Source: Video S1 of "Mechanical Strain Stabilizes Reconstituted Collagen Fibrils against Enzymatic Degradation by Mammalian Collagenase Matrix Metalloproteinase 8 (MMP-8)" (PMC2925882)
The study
The authors reconstitute bovine type I collagen (pepsin-extracted, uncross-linked) around two functionalized glass micropipettes in a small heated bioreactor, pull the pipettes 10–20 µm apart to strain the fibrils between them, then add active recombinant human MMP-8, a collagenase. There are no cells.

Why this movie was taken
It compares a strained and an unstrained region of one network during enzyme exposure. Imaging is label-free differential interference contrast (DIC, 60x). Top left: whole field with both pipettes and boxes marking the two regions (bar 10 µm). Top right: ROI #4, unstrained periphery, including two fibrils perpendicular to the image plane, which DIC shows as dots with light and dark edges (bar 1 µm). Bottom left: ROI #8, between the pipettes, strain running northwest-southeast; the black arrow marks fibrils perpendicular to the strain (bar 1 µm). Bottom right: normalized integrated edge intensity, a measure of detectable fibrils, against time (white, unstrained; grey, strained). Printed clock 00:00:00 to 04:00:30 (read as h:min:s); 25 frames.

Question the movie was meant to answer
How do collagen fibrils in the strained and unstrained regions change over time in the presence of MMP-8?

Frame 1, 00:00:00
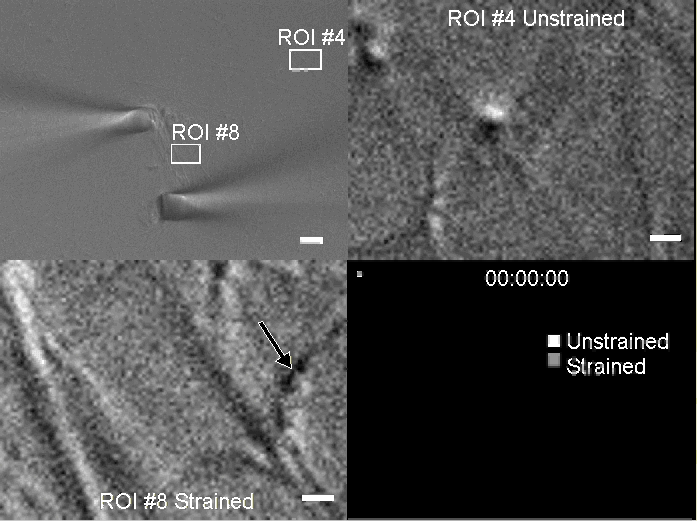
The system is a cell-free network of type I collagen fibrils, held together by noncovalent packing of staggered triple helices. Pepsin extraction trims the telopeptides needed for normal enzymatic crosslinking, so covalent bonds should not mask the loss of cut molecules. MMP-8 is known to cut all three chains about three-quarters of the way along the molecule; near body temperature the fragments unwind and can leave the fibril. The experiment asks whether tension changes this loss. Load could open the cleavage site to the enzyme, or stabilize the helix and packing and so hide it.

At time zero the network is still populated in both regions. Between the pipettes, thick fibrils or bundles run along the strain axis, one with a thinner strand splitting off, as expected if pulling has aligned and loaded them. The fibrils at the arrow cross that axis, so they probably carry little tension while meeting nearly the same enzyme, a useful internal control. The unstrained periphery contains two end-on fibrils and fainter in-plane ones. The edge-intensity plot has only its starting point, so no degradation can be judged yet. Later fading could mean cleavage, but also enzyme-independent dissolution or drift out of focus.

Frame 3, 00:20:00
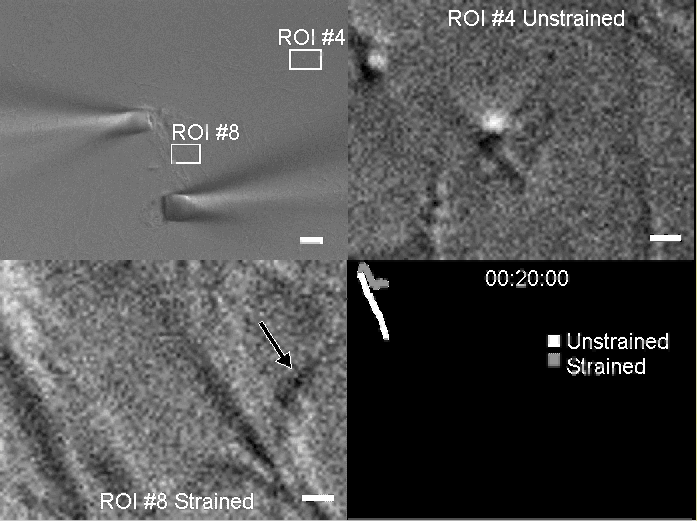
The unstrained network is already losing detectable fibrils steadily on the plot, whereas the strained network loses some in the first 10 min and then levels off, so the two curves separate by 20 min. This fits MMP-8 cutting exposed molecules at fibril surfaces, with the fragments unwinding and leaving; tension probably slows one of those steps. The fibrils that can be followed in the periphery do not yet show this loss. Both end-on fibrils persist, and the short in-plane strand beside the central one is clearer than at the start. The plotted fall therefore probably comes from thinner, fainter collagen, which would be expected to go first, although improving focus could hide some thinning of the thicker fibrils.

Between the pipettes, the central axial bundle keeps its contrast, while the left bundle softens and the thin strands beside both bundles are hardly traceable. The crossing fibrils at the arrow also weaken slightly. Such patchy softening could be defocus or tilt. The lower pipette has slid back about 1 µm along its own length, which does not bring it nearer the upper one, so there is no sign that the load was released. Protection is still tentative.

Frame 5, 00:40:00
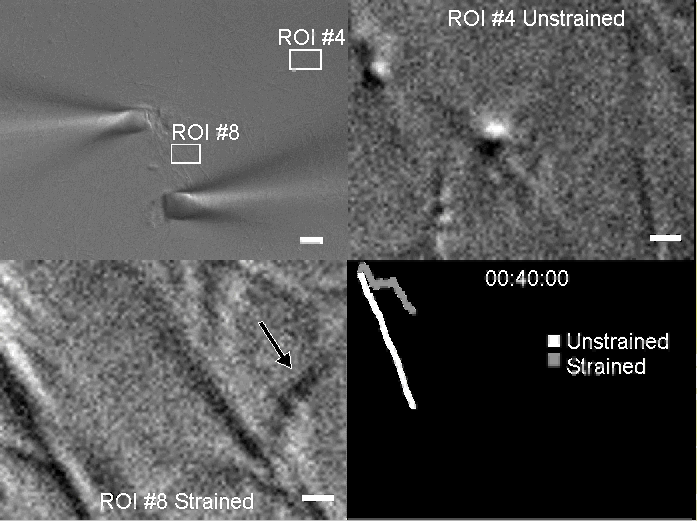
The unstrained network keeps losing detectable fibrils at a nearly constant rate, while the strained network leaves its plateau and begins losing them again, more slowly. Its total drop on the plot is now a little under one third of the unstrained drop, so tension appears to delay loss, not abolish it. The steady unstrained decline suggests that MMP-8 still has plenty of accessible surface collagen and is probably limited by enzyme activity or fragment release. Even so, the fibrils that can be followed in the periphery have not faded: both end-on fibrils and the in-plane strands near them are clearer than at the start. They have probably come into better focus as the field drifts, so the plotted loss must lie mainly in finer collagen.

Between the pipettes, the axial bundles remain continuous and regain contrast, and the strand beside the central bundle is distinct again. The crossing fibrils at the arrow are also clear, so the earlier softening was probably focal. Crossing and axial fibrils therefore do not yet differ visibly in their survival. The lower pipette is now about 2 µm from its starting place, still not closer to the upper one.

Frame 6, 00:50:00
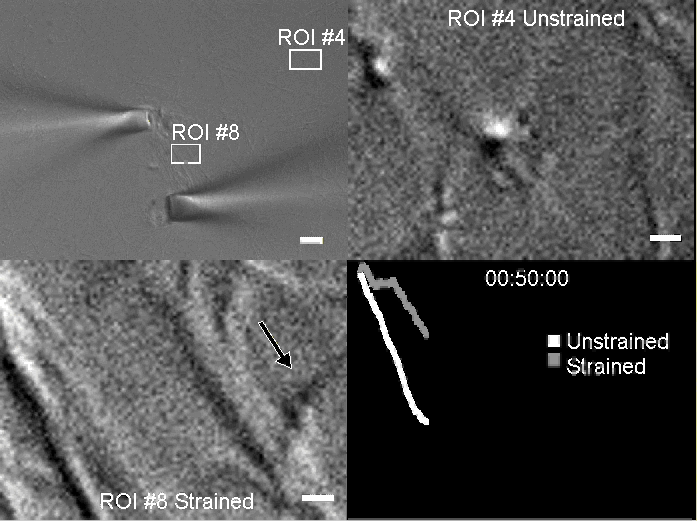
The unstrained network's loss slows to roughly half its earlier rate, the first departure from a nearly straight decline. The most easily cleaved collagen there may be running out, or its thin fibrils may already have fallen below detection; this weakens the earlier suggestion that accessible surface collagen was still plentiful, though ten minutes is a short test. Both end-on fibrils and the in-plane strands below them remain as clear as at any time so far, so the thicker collagen has not visibly been worn away.

The strained network, by contrast, keeps losing detectable fibrils and over this interval falls at least as fast as the unstrained one. Its total drop is now about two fifths as large, so its advantage reflects slower early loss rather than a permanent block. This decline is not visible in the larger structures: both axial bundles, the strands beside them and the crossing fibrils at the arrow all keep their contrast. MMP-8 is therefore probably removing fine fibrils between the bundles first. The lower pipette has slid about 3 µm from its start, so the direction of loading may be changing slightly.

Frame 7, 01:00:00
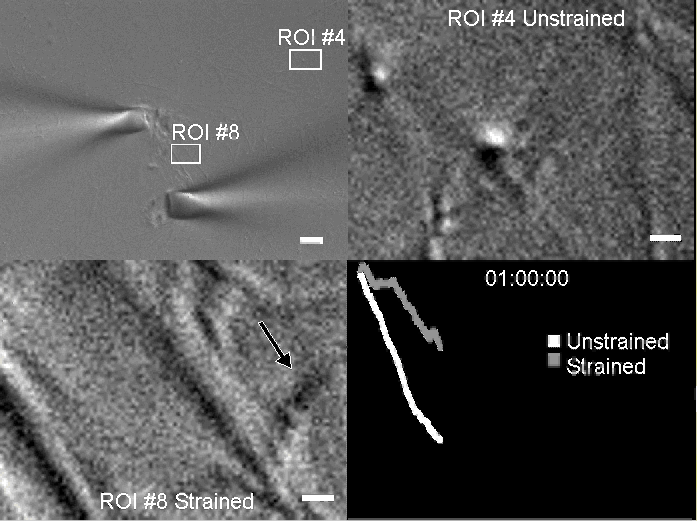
The unstrained network keeps losing detectable fibrils at about the reduced rate that began after 40 min, which strengthens the idea that its most easily cleaved collagen is running down. Its visible fibrils still have not followed: both end-on fibrils and the in-plane strands below them remain at or near their clearest. The whole group shifts together by about 0.3 µm, so the matrix or stage is drifting.

The strained network loses less over this interval, and its total drop is a little over two fifths of the unstrained one; its faster decline in the previous ten minutes was therefore not sustained. Its curve rises briefly before falling again. Regrowth of cut collagen is unlikely, so fibrils probably moved into focus or into the measured region. Consistent with this, the axial bundles stay continuous, a side strand sharpens, and the crossing fibrils at the arrow remain clear. The bundles move sideways by roughly half a micrometre, but part of that is the drift shared with the periphery; the rest could come from pipette movement or slow network relaxation.

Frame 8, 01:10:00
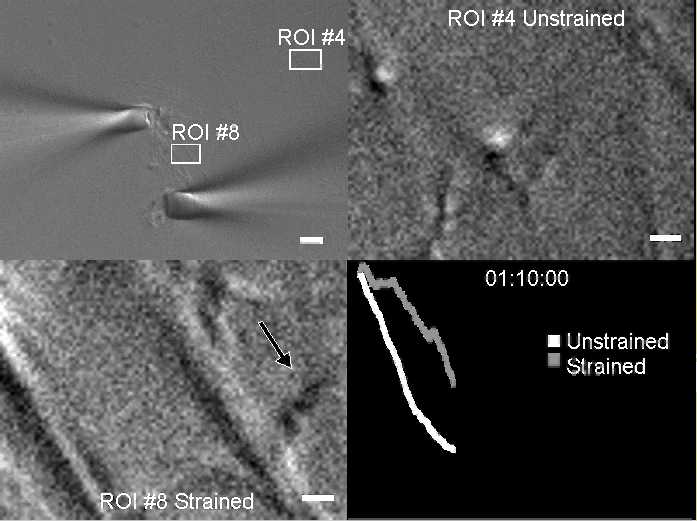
The visible fibrils of the unstrained periphery now begin to weaken for the first time: both end-on fibrils lose contrast and the in-plane strands below them fade clearly, though all persist. The plotted unstrained loss halves again over the same interval. MMP-8 may thus be visibly thinning the larger fibrils there only after most of the fine collagen has gone, although a focal change could contribute.

The strained network loses detectable fibrils about four times as fast as the unstrained one over this interval, close to the rate the unstrained network showed in its first 40 min. Its total drop reaches about three fifths of the unstrained drop. The slower loss noted at 60 min was therefore mostly a pause created by the brief rise, and the protection from tension is shrinking.

Between the pipettes, the axial bundles and the crossing fibrils at the arrow remain distinct, with only modest softening. Cleavage may be removing fine strands around the bundles or relaxing their tension, exposing more collagen to MMP-8. Continued strained loss argues against the enzyme having simply died.

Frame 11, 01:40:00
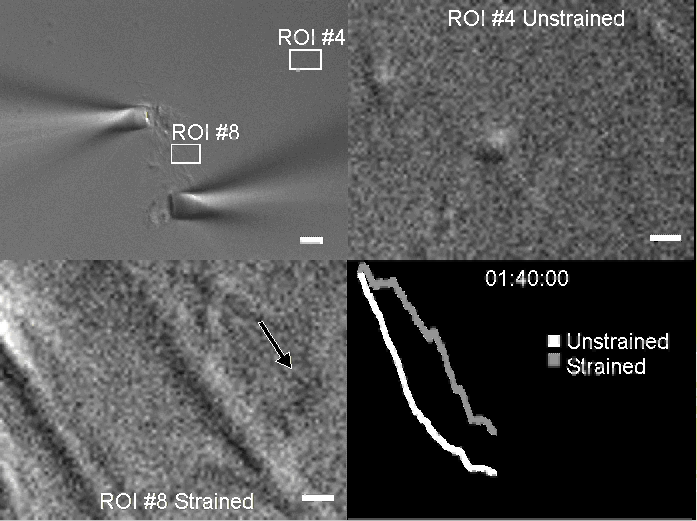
Collagen loss is now slowing in both regions, and the strained network is catching up: its total drop is nearly four fifths of the unstrained one. The unstrained network first loses detectable fibrils quickly, so the slowdown I noted at 70 min was not yet lasting, then almost stops after about 85 min. Its thicker fibrils show their main visible loss here: both end-on fibrils fall to about half their contrast, and the in-plane strands below them fade to faint traces.

The strained network falls steeply until roughly 85 min, then more gradually. The crossing fibrils at the arrow fade alongside the peripheral strands, losing about half their contrast, and are barely traceable by 100 min, while the central axial bundle in the same field loses only about a tenth of its contrast. Crossing fibrils meet nearly the same enzyme as the bundles, so their unstrained-like timing fits protection by load; greater bundle thickness could also explain it. The side strand beside the central bundle weakens but is still visible. The lower pipette has slid about 4 µm from its start, mostly across the line between the tips, so the load has not clearly been released.

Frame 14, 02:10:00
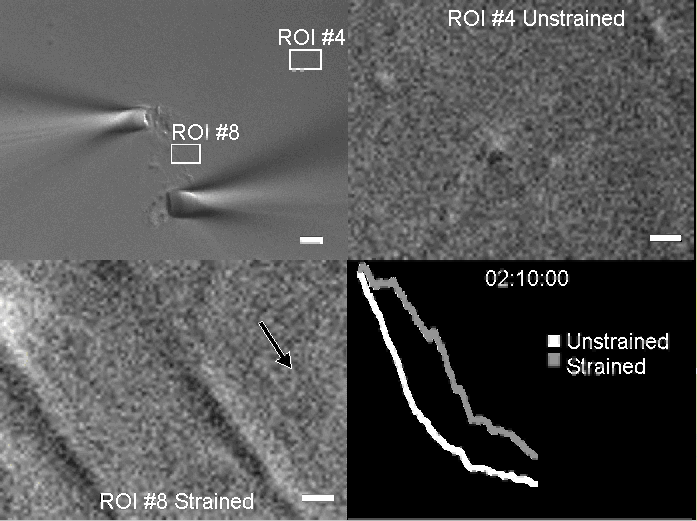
The strained network is now losing detectable collagen about twice as fast as the unstrained one, bringing its total drop to roughly seven eighths of the unstrained drop. Its loss nearly pauses until about 110 min, then resumes and steepens, so the slowing I noted at 100 min did not last there. The side strand beside the central bundle and the crossing fibrils at the arrow sink to the background level by 120 min, strengthening the case that thin or poorly loaded collagen goes first.

The axial bundles persist but soften, and the upper part of the central one is nearly lost. MMP-8 may now be eroding loaded fibrils too, with lost neighbours or slackening reducing their protection, although tilt or defocus could add to the fading.

The unstrained network creeps downward more slowly. Both end-on fibrils weaken but remain traceable, and faint remains of the in-plane strands below them are still just above noise. A further in-plane fibril at the edge of this region, away from the end-on pair, also survives, so the periphery is not yet empty.

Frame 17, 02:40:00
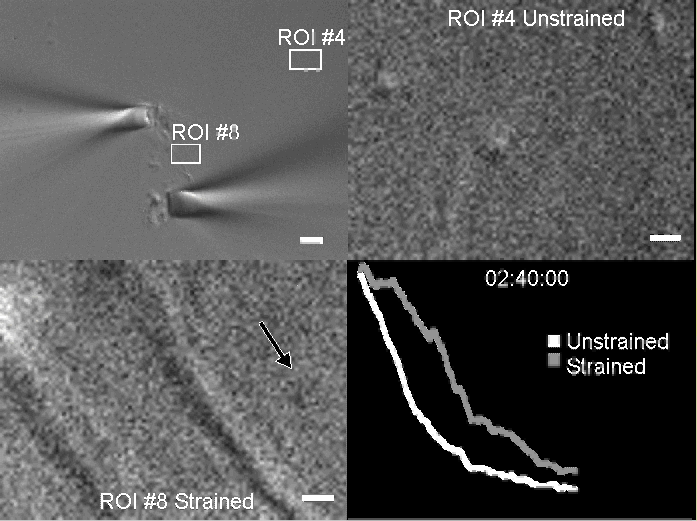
The strained network falls until about 150 min and then levels off, while the unstrained network loses little. The strained drop is now about nine tenths of the unstrained one, so tension has delayed detectable loss far more than it has reduced the final amount. Both curves flatten in the last ten minutes, probably because little thin collagen remains above the detection floor; declining MMP-8 activity could also contribute now that neither region shows much continued loss.

The upper part of the central axial bundle becomes traceable again, so I was wrong to treat it as nearly lost; tilt or defocus probably hid it. A wavy side strand beside that bundle also reappears at about 140 min and then fades, so its absence at 120 min was not complete loss. The left bundle weakens at the end, which may be focal or real erosion; both bundles have shifted sideways by about a third of a micrometre. The crossing fibrils at the arrow stay close to background, supporting real loss there. In the periphery, both end-on fibrils and traces of the in-plane strands persist faintly, the end-on pair perhaps because DIC views them along their length.

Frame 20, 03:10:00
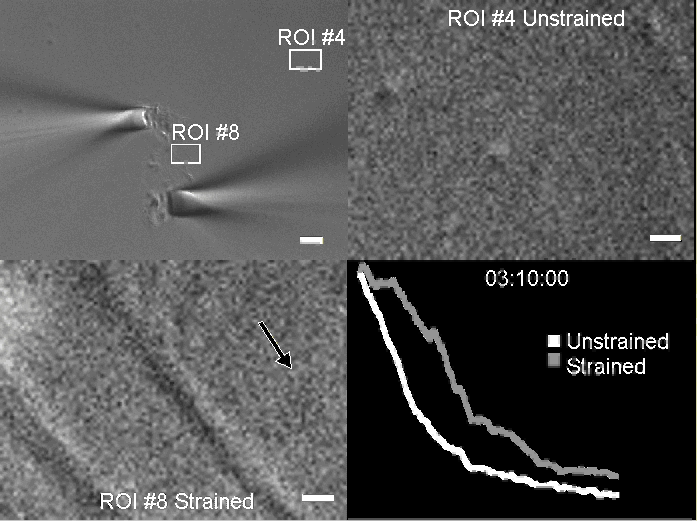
Collagen loss has slowed to a creep in both regions, at similar average rates that are less than a tenth of the unstrained network's early rate. The strained curve is nearly flat until about 180 min, then dips slightly, leaving its total drop near nine tenths of the unstrained one. With very little thin collagen left to detect, the unstrained curve is probably close to its noise floor. The strained plateau means something different, because two continuous axial bundles remain. They are probably thick, loaded collagen that MMP-8 erodes slowly from the surface, though reduced enzyme activity could also contribute.

The left bundle is still continuous but no stronger than at 160 min, so its weakening then may be real erosion rather than a focal dip. The central bundle looks narrower and straighter, has shifted sideways by roughly a third of a micrometre and lies a few degrees more tilted than before. That turn is in the direction in which the lower pipette slid, so the bundle is probably still attached and under some load. The crossing fibrils remain absent, while both end-on fibrils are barely traceable.

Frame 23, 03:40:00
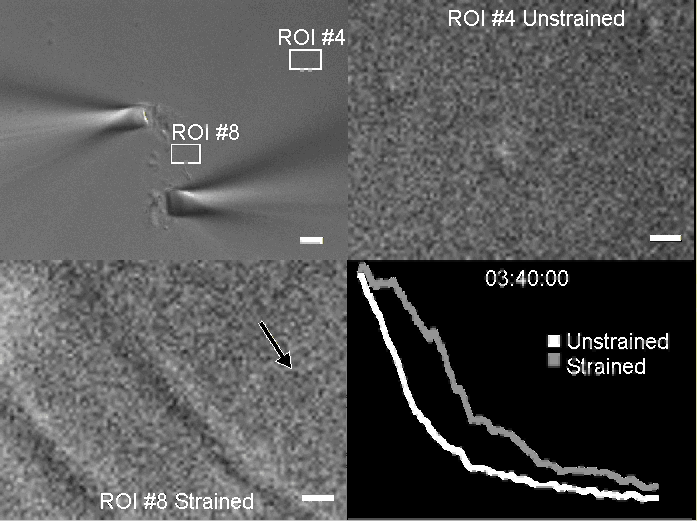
The strained network gives up about two fifths of what it still held over the unstrained one. It loses several times as much detectable collagen over this interval, bringing its total drop to about 95% of the unstrained drop. The strained curve falls until about 210 min and then levels off, so the plateau I described at 190 min was temporary. MMP-8 is probably still eroding the loaded collagen, which would argue against the enzyme having run out.

The central axial bundle fits this only partly: its upper part fades into the background while the lower part stays continuous but softer. It has also moved sideways by a few tenths of a micrometre, and the same stretch has recovered before, so tilt or defocus could explain some of the fall. The left bundle persists, and the crossing fibrils stay absent.

The unstrained network barely changes, consistent with a detection floor; its central end-on fibril remains traceable, but the other is hard to separate from noise.

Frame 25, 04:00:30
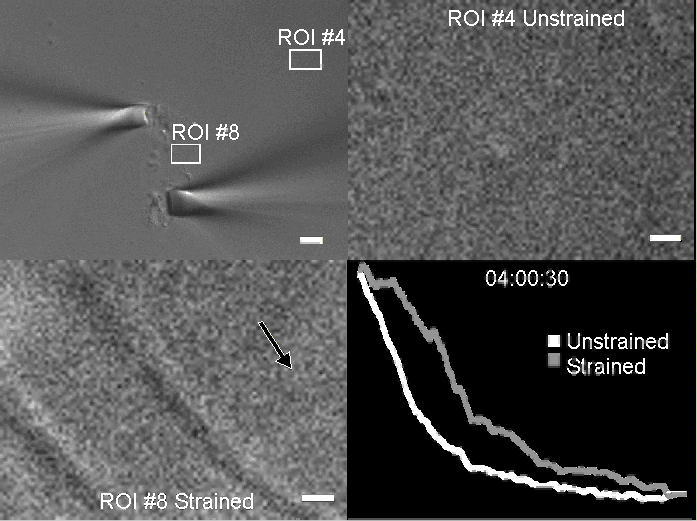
The strained network's measurable advantage disappears: just before 230 min its edge-intensity curve steps down while the unstrained curve steps up by a little over half as much, and the two meet and stay flat. Part of this closing is therefore not loss of strained collagen; the unstrained rise is most likely fluctuation near its detection floor, since its central end-on fibril is now barely above noise.

Equal curves do not mean equal collagen. Two continuous axial bundles still lie between the pipettes at about half their peak contrast, perhaps too soft-edged to register strongly, while the crossing fibrils have not returned. The central bundle's upper part is traceable again, so its fading at 220 min was largely focal and is weak evidence for late erosion.

Overall, half of the measured drop takes about 35 min without strain and 70 min with it. The visible fibrils lag behind the plot: peripheral strands and crossing fibrils both fade mainly between 60 and 100 min, whereas axial bundles last to the end. Tension thus probably slows MMP-8 cleavage or fragment release without preventing loss. Bundle thickness remains an alternative, and enzyme-independent dissolution cannot be excluded without an enzyme-free control.

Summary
Detectable collagen is lost from both regions of this cell-free network during exposure to MMP-8, but later where fibrils carry load. MMP-8 is known to cut all three chains of the triple helix; the fragments can unwind, and without enzymatic crosslinks they can leave the fibril. On the plot, the unstrained network loses detectable fibrils almost linearly for 40 min, reaches half its total drop near 35 min, then slows and creeps after about 85 min. Its visible fibrils lag behind: end-on and in-plane fibrils stay clear, or become clearer, until about 60 min, lose most of their contrast by 100 min, and fade to near noise by the end. Faint in-plane remains last beyond 130 min. The early plotted loss therefore probably comes from finer collagen.

The strained network loses some fibrils, pauses until about 25 min, reaches half its drop near 70 min and falls fastest between about 60 and 85 min. Its crossing fibrils sink to background by about 120 min, while two axial bundles remain at 240 min with about half their peak contrast. The curves meet near 230 min. Tension probably slows cutting or fragment release, and that protection may weaken as neighbouring fibrils are lost or the network slackens.

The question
Detectable collagen falls in both regions, quickly without strain and with a delay under strain. The movie answers this clearly as a description. At 50 min the unstrained network has lost about two thirds of its eventual drop, the strained one about a quarter; at 160 min the gap is small, and by 230 min it is gone, partly because the unstrained curve rises slightly. The images agree on the order, though not on the early timing: peripheral fibrils are faint by 160 min while axial bundles persist at 240 min, so equal curves do not mean equal collagen.

It only partly answers whether tension causes the delay. Applied strain protects fibrils in several other studies (PMC12820382), but stretch speeds digestion of lung strips by bacterial collagenase (PMC4940411), so the effect depends on enzyme and tissue. Here bundle thickness, local density and focus differ or vary, and no enzyme-free control is shown. The lower pipette slides about 4 µm, mostly across the line between the tips, so it turns the load without clearly releasing it.

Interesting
1. Crossing fibrils fade on nearly the same schedule as the unstrained peripheral strands (half gone near 80 min), while axial bundles beside them, under nearly the same enzyme, have barely weakened by then. Load could protect individual fibrils, or thickness could. I am confident of the difference, unsure of the cause. Test: stretch fibrils of matched diameter, then release them mid-digestion.

2. The strained network starts slowly and then accelerates, unlike the steadily slowing unstrained one. Loss of some fibrils might slacken others and end their protection, although focus changes contribute to single steps. Confidence is low to moderate. Test: record force on the pipettes during digestion, and compare constant force with constant extension.

3. Granular material beside the lower pipette is left behind as the tip slides away during the first 80–100 min, sharpens near 160 min and remains at 240 min, when fibrils between the pipettes have thinned. It could be compacted collagen resisting MMP-8, or denatured aggregate or other debris; focus may explain the sharpening. I am fairly sure it is present, not what it is. Test: label intact and denatured collagen with separate probes, and repeat without enzyme.

